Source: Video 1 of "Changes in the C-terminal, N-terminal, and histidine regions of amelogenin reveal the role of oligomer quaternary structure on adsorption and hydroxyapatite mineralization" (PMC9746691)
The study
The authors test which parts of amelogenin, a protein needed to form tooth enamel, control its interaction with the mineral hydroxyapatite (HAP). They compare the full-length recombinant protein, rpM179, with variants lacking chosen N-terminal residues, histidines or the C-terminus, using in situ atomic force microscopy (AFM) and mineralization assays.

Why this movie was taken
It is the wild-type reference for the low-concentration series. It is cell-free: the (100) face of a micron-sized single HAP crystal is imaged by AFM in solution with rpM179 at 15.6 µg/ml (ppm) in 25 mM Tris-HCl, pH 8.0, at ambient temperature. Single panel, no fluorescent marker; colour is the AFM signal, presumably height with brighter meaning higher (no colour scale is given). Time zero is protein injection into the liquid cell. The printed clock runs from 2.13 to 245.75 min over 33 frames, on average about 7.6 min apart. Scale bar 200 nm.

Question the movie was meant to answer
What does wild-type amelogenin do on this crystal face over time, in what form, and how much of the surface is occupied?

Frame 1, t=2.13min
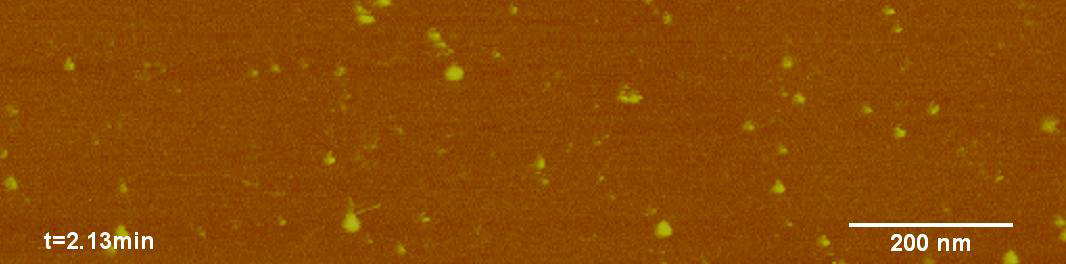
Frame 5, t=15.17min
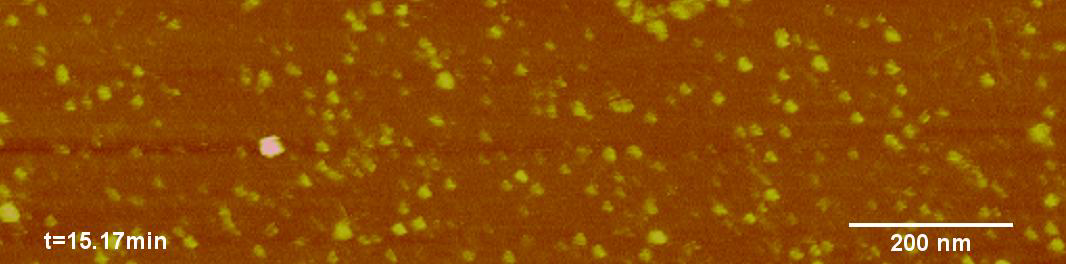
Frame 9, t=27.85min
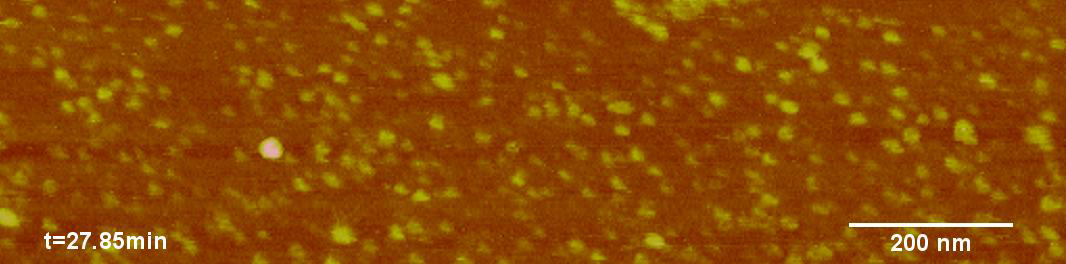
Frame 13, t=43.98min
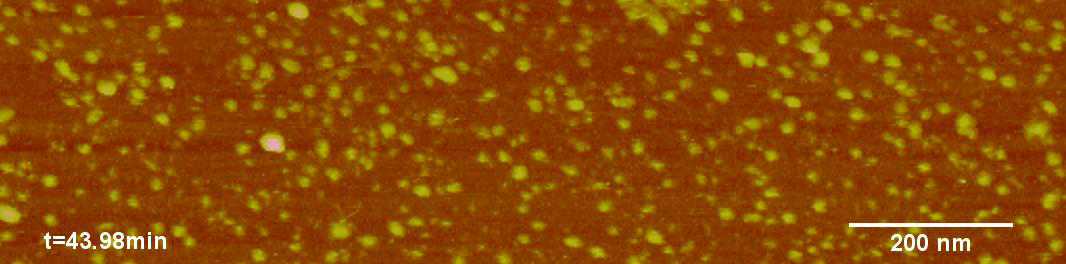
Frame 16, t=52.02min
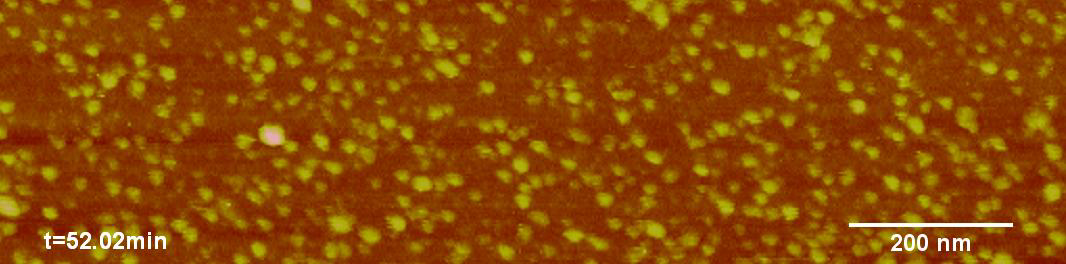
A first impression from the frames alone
A free-standing bent strand looks too long to be one amelogenin chain. A thin, low, hairpin-like strand is absent at 2.13 min, present at 4.88 min, traceable to about 22.6 min, then fades as particles accumulate. Judged against the scale bar, its contour is very roughly 100-150 nm. A fully extended chain of about 179 residues would reach only about 65 nm (established peptide geometry), so a single unfolded monomer cannot easily explain it. It could be an end-to-end assembly of several molecules, an early chain or ribbon-like form beside the oligomers, or a contaminating polymer. Its curvature and its orientation off the scan direction argue against a tip streak. Its fading could be disassembly into particles, burial or loss of resolution.

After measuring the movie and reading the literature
Long strand is probably stray polymer, not amelogenin
One thin bent strand, about 140-180 nm long, really does land on the mineral in this movie, but similar strands lie on one other crystal in this study before any protein was added, so it is more likely a stray polymer than a chain of the enamel protein; its chemistry was never tested.

What is missing comes first: nothing in the movies identifies the strand's chemistry, and protease, polylysine-only or raw-height tests cannot be run here. The crystal of this movie was also clean in buffer (Fig S2A), which speaks against material already lying in this field.

One strand, in one movie, is real. It is missing at 2.13 min, present at 4.88 min, clear for six frames and faint in a seventh. In 5 of 5 measured frames its contour is 142-181 nm, and its straight arms alone give 143-178 nm. An extended amelogenin chain is about 65 nm (established geometry), so one molecule cannot span it. Colour scaling suggests a height near 1 nm (assuming linear colour). It keeps its place among nearby particles, except that part of it lay about 15 nm away in frame 2. That is how a flexible polymer settling on a surface would behave (inference), and not how a tip streak would.

The first reader asked for buffer-only strands as the refuting test. The paper contains such a picture on 1 of 6 crystals: Fig S2C, the H2 crystal before protein, has several thin curved strands, also seen in Video 3 at t=0. The traced pieces there are shorter, 83 and 38 nm, so the match is in kind, not in length. The other four movies opened show no clear strand, one being untestable. Crystals were mounted on poly-L-lysine, and a 70-150 kDa grade is 175-350 nm long. A chain shed during injection would fit; this is inference. Published amelogenin ribbons are thicker, wider, slower and need calcium and phosphate.

On the H2 crystal some strand sites later appear as gaps in the protein layer. Tested one by one, 5 of 13 strand-like objects do so, and 0 of 33 compact control objects; 8 of 13 do not, so my earlier pooled statement is narrowed. In the present movie the path looks sparsely covered (0-12% against 12-31%), but the better registered repeat gives only the 5-23% level in frames 10-31 and no exclusion in frames 5 and 8. Fig 3 plots coverage without mention of either. Why the strand fades is open.

Conclusion: the observation and 'longer than one chain' hold for this strand. A stray polymer is the best reading (about 70%); an amelogenin assembly is about 15%. The main use is a caution for such coverage measurements.

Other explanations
(a) Another polymer in the protein stock, e.g. nucleic acid from the bacterial preparation, or an unknown one: about 30%, part of the 70%. For: arrival after injection. Against: does not by itself explain strands in buffer on the H2 crystal. (b) End-to-end amelogenin assembly or early ribbon, about 15%. For: arrived after injection, too long for one chain, and this crystal was clean in buffer. Against: one strand among hundreds of oligomers; strands on another crystal before protein; published ribbons need calcium and phosphate, take days and are 3.4 nm high and 16.7 nm wide (PMC4806362). (c) One unfolded chain, under 2%: 5 of 5 measured frames are too long. (d) Tip streak or scan/compression artefact, under 2%: seen in six successive frames, moves with the surface, crosses scan lines. (e) Crystal step or crack, about 5%: absent in frame 1, changes shape. About 6-8% left for causes not listed. Fading: break-up into particles and burial are not supported because the path stays sparsely covered; lost tip sharpness, lost contrast and desorption remain open.

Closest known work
Nearest: PMC9746691 (source, opened): buffer-only Fig S2C shows strands of the same general kind before protein; differs in being another crystal and in shorter traced pieces. PMC4806362 (passages opened): amelogenin nanoribbons, also elongated, but 3.4 nm high, 16.7 nm wide, tens of microns long, over days, with Ca and phosphate. PMC13045765 (passages opened): polylysine 70-150 kDa has 175-350 nm contour; on glass, no report of stray strands on apatite. PMC3184955 (passages opened): monomer structure and nanospheres; no such strand in those passages. PMC7216246 (abstract only): amyloid-like assembly at pH 6. Tao et al. 2015 and 2019, which share these data, were not found in the searches and not read. What is left as new: only the gaps over some pre-existing strands on one H2 crystal.

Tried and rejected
Tip streak rejected by registration to neighbouring particles. Path wiggle rejected by straight-arm sums. Decoration or break-up into particles not seen. Burial not supported, weak alone. Frame 7 trace discarded. My earlier pooled claim that 'the strand sites' of Video 3 become gaps was too wide: separately, 5 of 13 objects have a median null rank below 5% over 8 frames (4%, 0%, 0.4%, 2.8%, 0.8%) and 8 do not (18-76%). Registration there is imperfect (frame-to-frame correlation 0.34-0.71), which could hide gaps at the right side but is not shown to. The 13 objects include small ones that may not be strands.

